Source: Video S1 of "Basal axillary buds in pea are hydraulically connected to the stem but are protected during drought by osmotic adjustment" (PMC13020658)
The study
The authors use optical dendrometers, fixed close-up time-lapse cameras, to follow the dimensions of node-2 axillary buds and the adjacent stem in pea (Pisum sativum cv. Torsdag), in well-watered and droughted plants. Profile area is used as a proxy for turgor as well as growth.

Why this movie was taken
It is one replicate, W1, of the well-watered treatment (watered to field capacity every 2 days; 12 h photoperiod, 24°C day, 12°C night). Stipules at node 2 were cut off at 14 days after sowing to expose the bud. No fluorescent marker is used; tissues are seen in profile against a bright field. The single view contains the stem, the node-2 bud and a fixed black paper strip, the reference for thermal expansion of camera parts. Dendrometers recorded every 5 min; the interval between movie frames is not stated. The number at top left runs from 17 to 53, apparently plant age in days, though it has no unit. No scale bar.

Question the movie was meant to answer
How do the dimensions of the bud and the adjacent stem behave, within each day and over weeks, in a well-watered plant?

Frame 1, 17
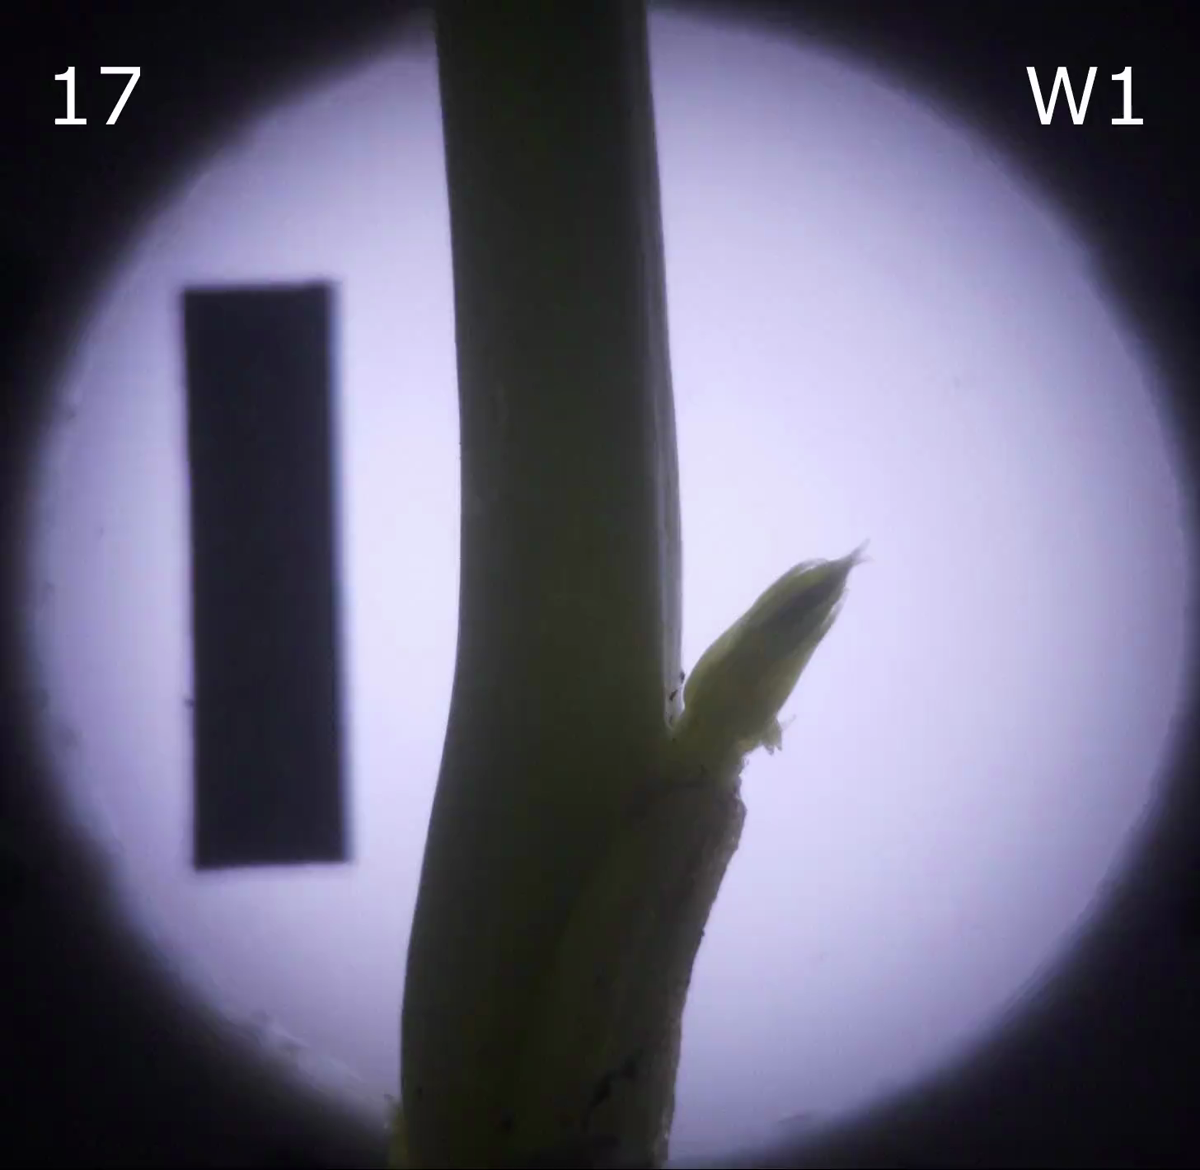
The system is a pea shoot node: a stem carrying water in its xylem, and a small axillary bud drawing on that supply from the axil of the node-2 leaf. In pea the first two nodes bear only rudimentary scale leaves [PMC10742580]. The bud is a complete miniature shoot, with a meristem wrapped in young leaves and stipules. In intact pea such buds are often held back by apical dominance, in which auxin from the shoot tip, strigolactone, cytokinin and competition for sugar all take part.

Two processes set the size of either organ. Living cells swell and shrink reversibly as water moves between them and the xylem, typically losing water when daytime transpiration lowers xylem water potential and refilling at night. Cells also enlarge irreversibly when turgor stretches yielding walls. Tracking both profiles asks whether bud and stem share the daily water rhythm, and whether the bud grows over weeks without drought.

At day 17, three days after stipule removal, the bud is closed and spindle-shaped, its leaves still folded around a denser core and ending in a frayed tip. The stem looks smooth and firm, with no wrinkling to suggest water deficit. The brown, frayed tissue along the stem flank below the bud is probably the cut leaf and stipule base. The small green, toothed structure between it and the bud looks alive, and is probably the bud's lowest small leaf or an accessory bud. One frame cannot show whether the bud is dormant or slowly growing.

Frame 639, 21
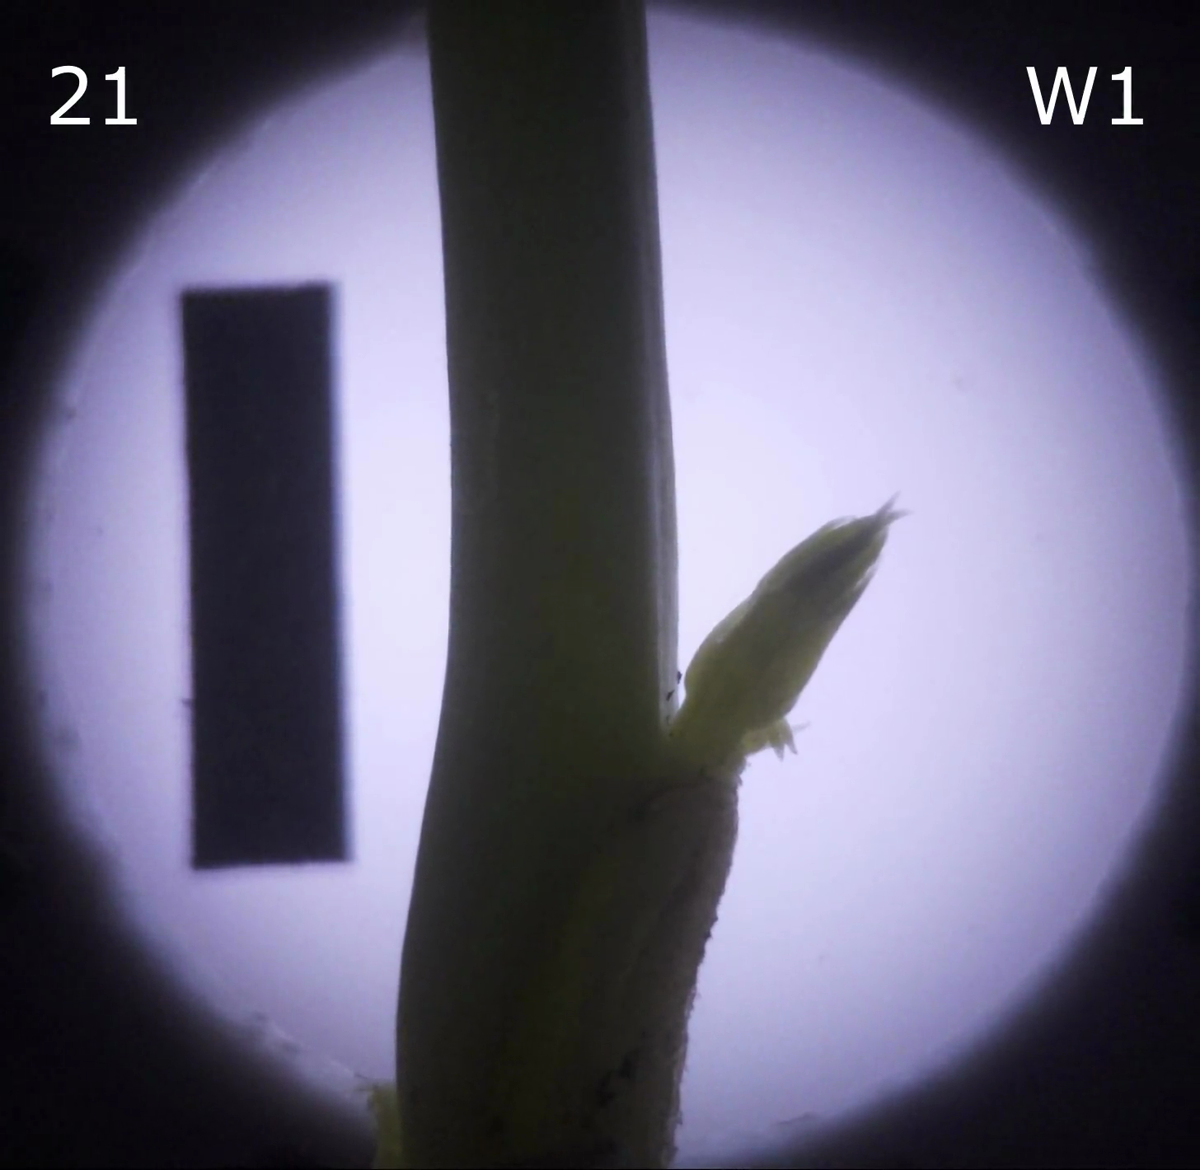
The bud makes a short burst of growth, then stops. Growth is already under way as day 17 begins, quickens, and ends sharply about three-quarters of the way through that day. By then the bud reaches about a fifth farther from its axil and its profile area is up by a third. It then holds that outline to within about 1% through day 21. Because the gain persists for days, it is mostly irreversible: turgid cells in the bud's axis and young leaves take in water while their walls yield. The small toothed structure beneath the bud lengthens in the same hours, and the shoot at the node below roughly doubles its visible area and then stops too. Tilt of one bud could not produce that shared growth.

The leaves stay folded around the dense core, so the bud has enlarged without opening into a branch. The following pause suggests renewed restraint, by apical dominance or limited sugar supply, rather than water shortage, since bud and stem stay plump. Stipule removal might have triggered the burst, but this plant alone cannot show that.

The stem widens by about 2.6% by day 21. It climbs in small daily steps and gives back only about 0.2–0.3% within a day, so slow radial growth accounts for most of the gain.

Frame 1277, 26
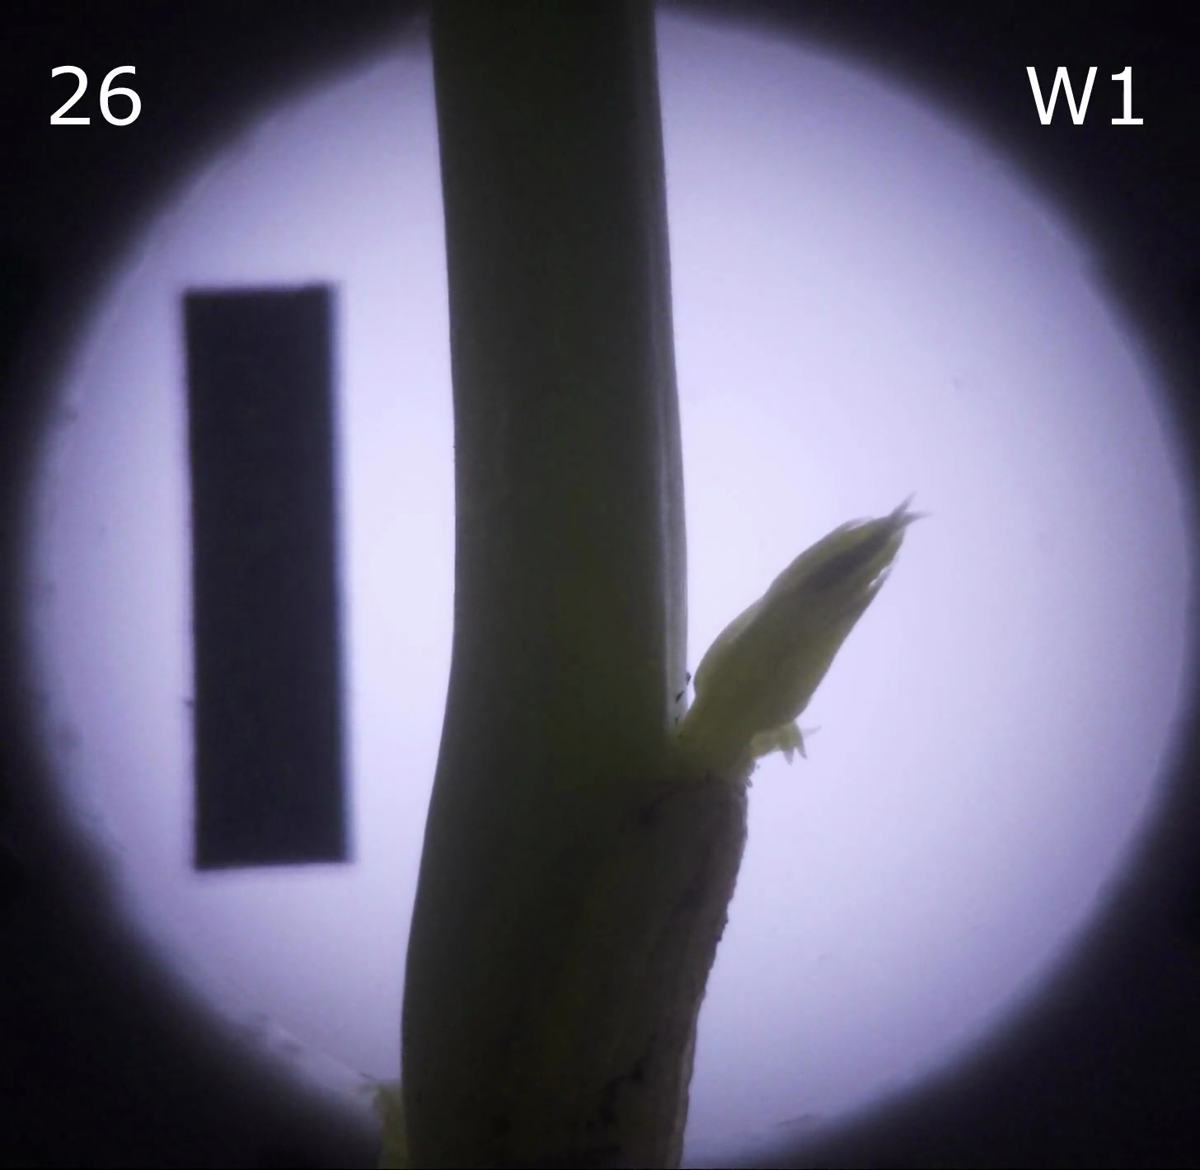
The bud remains held back for about five more days: its axis barely elongates and no leaf unfolds, so the pause is more than a brief gap after the early burst. Its length and profile area rise by only 1–2%. Within each day the profile swells and shrinks by roughly half a percent, largest near the end of one clock day and the start of the next. That small swing fits reversible water exchange in a well-watered organ, though it is not far above the limit of this view. The bud stays plump and firm, which makes lack of turgor an unlikely cause. Arrest with water available fits hormonal or sugar-based restraint, though this view cannot tell these apart.

The folded leaves loosen slightly near the tip, where small gaps between their margins, already faintly present at day 21, widen by day 26. The exposed edges may be drying and pulling back, or inner leaves may be growing slowly; neither amounts to outgrowth.

The stem ends about 2.3% wider. It climbs on almost every day and falls back by only 0.2–0.3% before climbing again, so slow radial growth explains the trend and reversible swelling only the small dips. The stem therefore keeps thickening while the bud beside it is arrested.

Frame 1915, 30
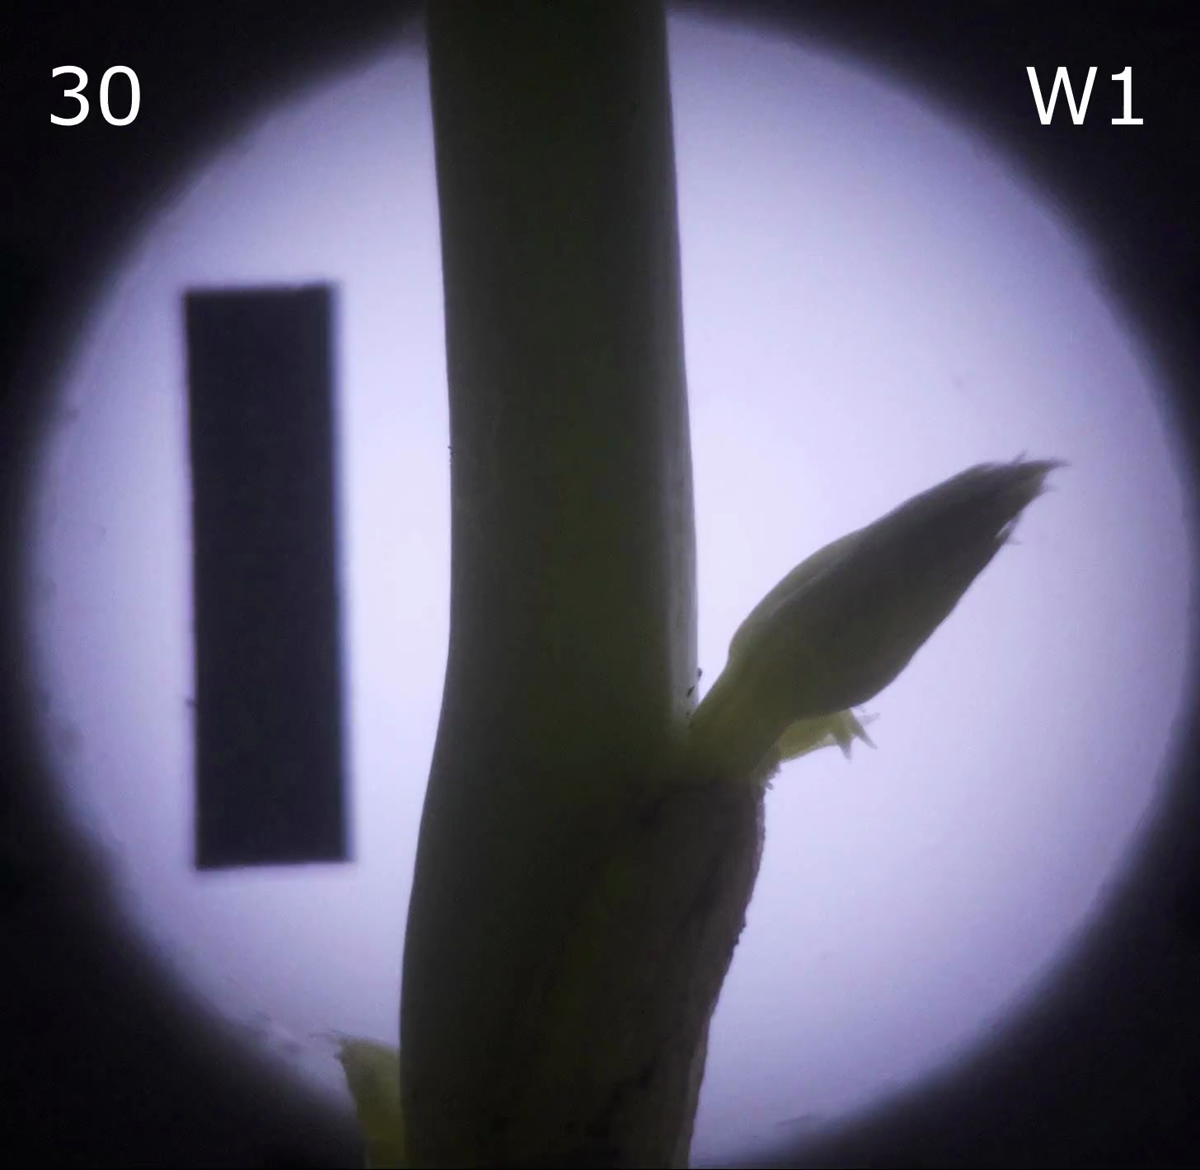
The bud escapes its arrest and begins to grow out. It stays flat until late in day 27, then gains about a tenth in profile area during day 28. The surge comes on day 29: from about the middle of that day growth accelerates, adding more than a quarter in area by day's end, and it slows again during the second half of day 30. Over the interval the bud reaches about a third farther from its axil and its profile area rises by nearly three-quarters, on a lengthening basal stalk. So large a gain, far beyond its daily swings, is irreversible growth: cells of the axis and young leaves take up water as their walls yield, probably with new cell division. The bud also transmits less light, consistent with thicker tissue, and leans away from the stem while its leaves stay folded.

A second shoot structure at the edge of view below, perhaps the node-1 bud, also starts to enlarge on day 29 and roughly triples its visible area, hinting at a plant-wide release. Weakening apical dominance or more available sugar could cause this; the movie cannot say which.

The stem widens about 6%, quickening from day 27 onward as the bud is released. It does not return to its earlier width, so this is probably faster radial growth rather than rehydration.

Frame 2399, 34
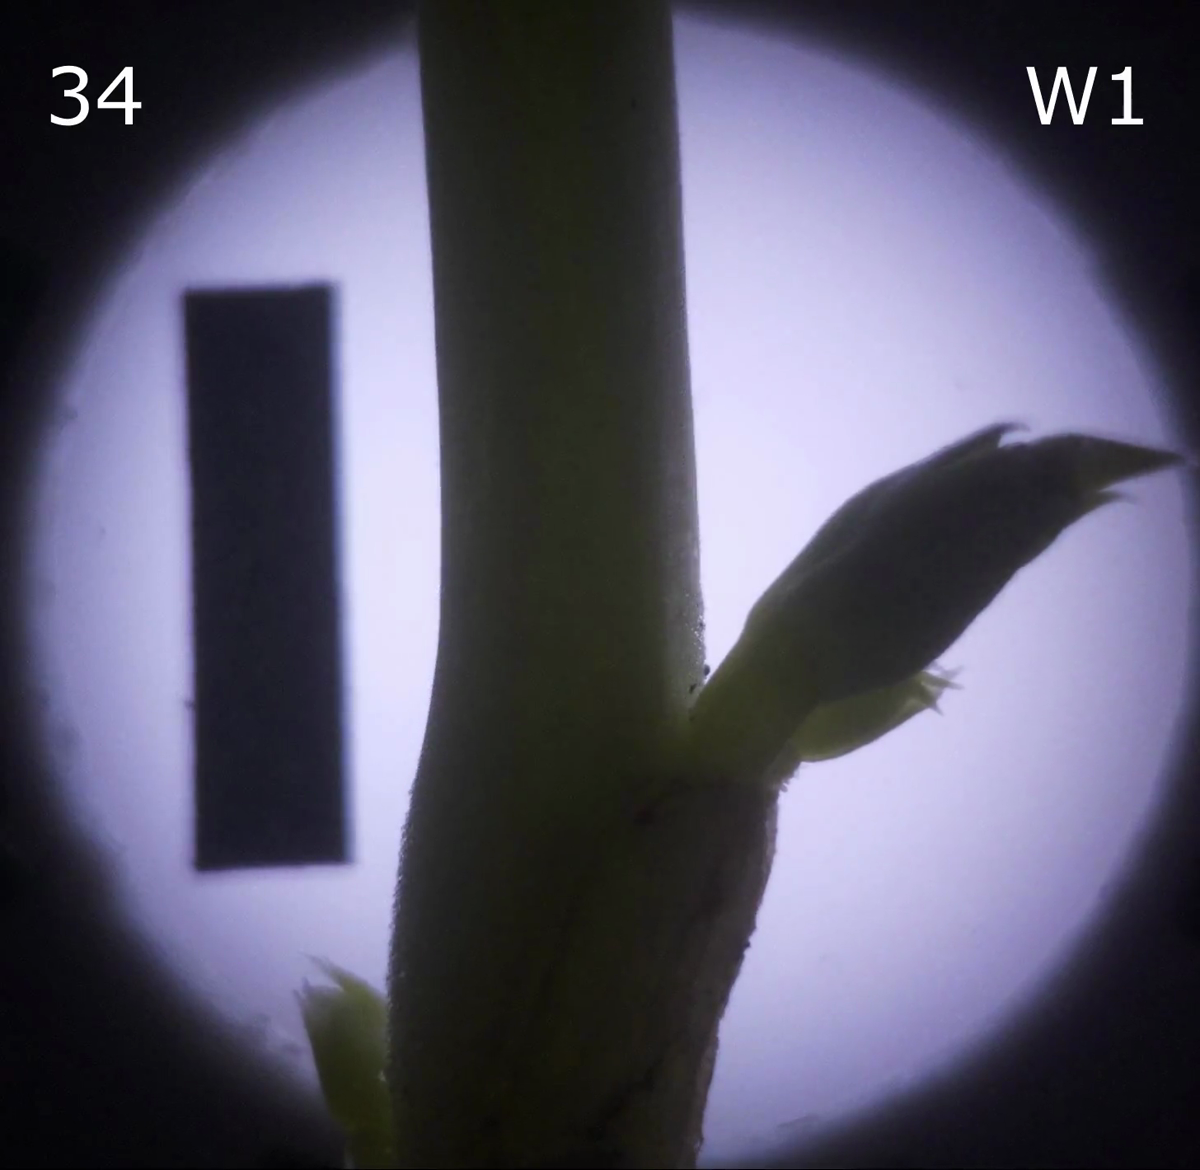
The bud's outgrowth continues in steps, and its inner leaves now begin to emerge. The bud barely changes until late on day 31. Around the middle of day 32 its outer leaves part at the tip and a pointed, folded younger leaf pushes out between them. Extension then slows through day 33 and resumes by day 34, leaving the bud reaching about a fifth farther from its axil than at day 30 and nearly half larger in profile area. The inner leaf advances past the outer margins, so its own cells are probably expanding, beyond any swelling of the whole bud. The pauses could reflect daily growth rhythms, developmental steps or the alternation of watered days.

The toothed structure beneath the bud nearly doubles in length, so it is living and growing, as expected of the bud's lowest small leaf or an accessory bud. The lower-node shoot roughly doubles its visible area, strengthening the case for a release that is not confined to one bud.

The stem widens another 6–7%, its fastest rate so far, without losing the earlier gain. Most of each day's step falls in one half of the clock day and little or none in the other, so radial growth itself appears to follow the day–night cycle.

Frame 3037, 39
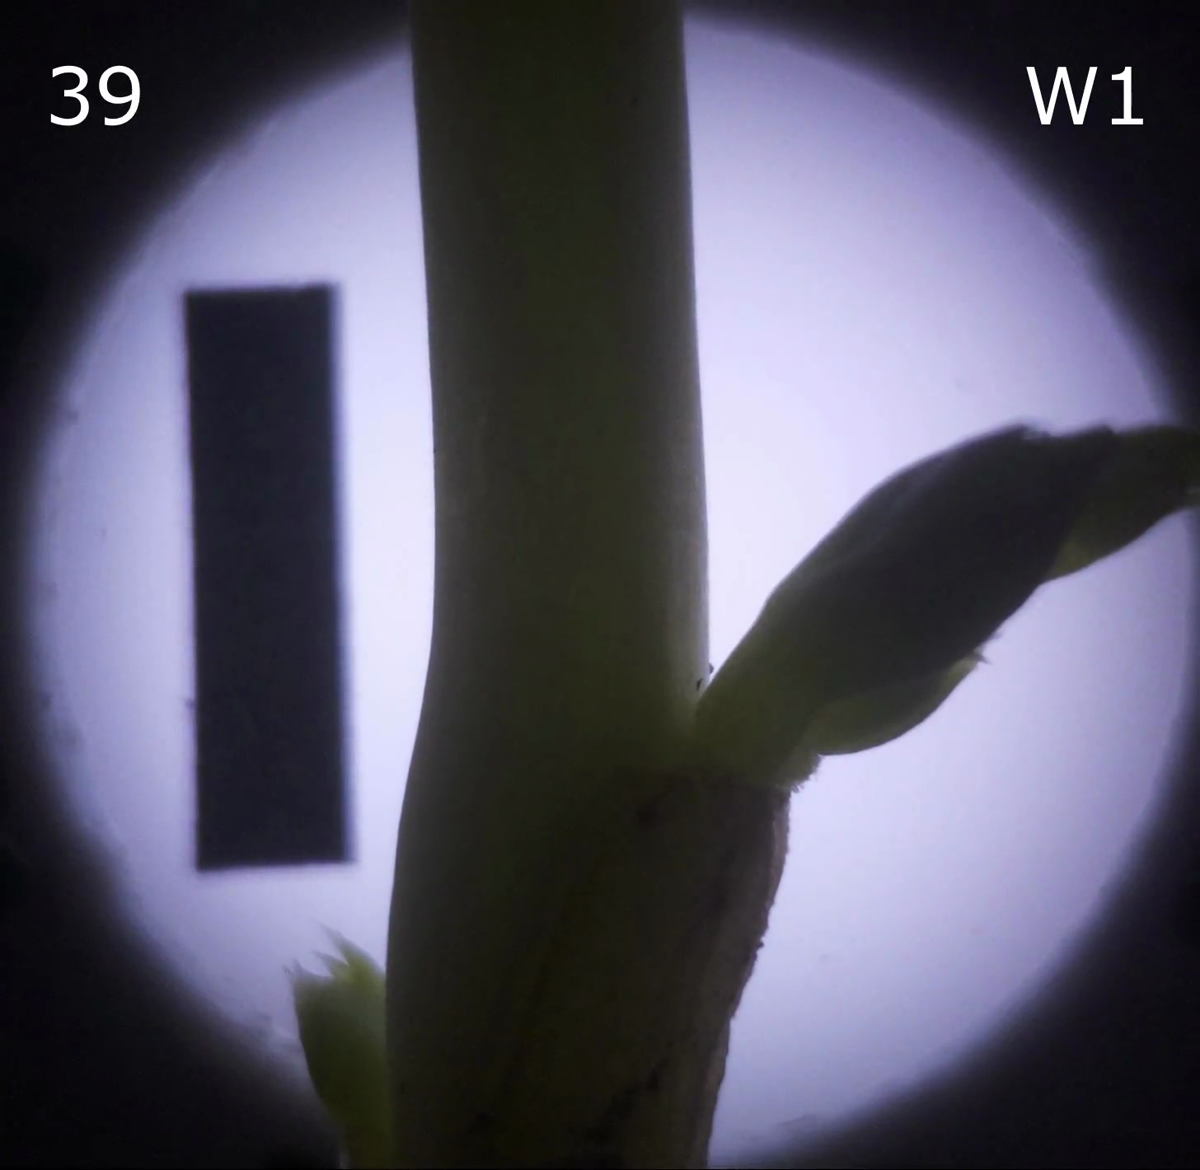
The bud keeps growing out, but almost all of the visible gain comes early in the interval. A last surge during day 34 slides its younger leaf tissue past the outer leaf margin and, by day 35, beyond the field of view, leaving a step where one layer emerges from the other. The stalk and the outer leaves thicken a little further until about day 37, after which the visible outline is essentially constant. Growth may have shifted to younger leaves and internodes nearer the tip, now out of sight, or the bud may be slowing again. Because its end is hidden, the constant outline cannot by itself tell these apart.

The toothed structure beneath the bud fills out more than it lengthens, consistent with expansion of a living leaf or accessory bud. The lower-node shoot enlarges by roughly a quarter, mostly by day 35, so it slows at much the same time.

The stem widens about 6%, climbing day after day without visible reversal. That further favours radial growth over rehydration, and shows the stem growing on after the visible bud has levelled off. A thicker stem might accommodate more vascular supply to the branch, but its inner tissues cannot be seen.

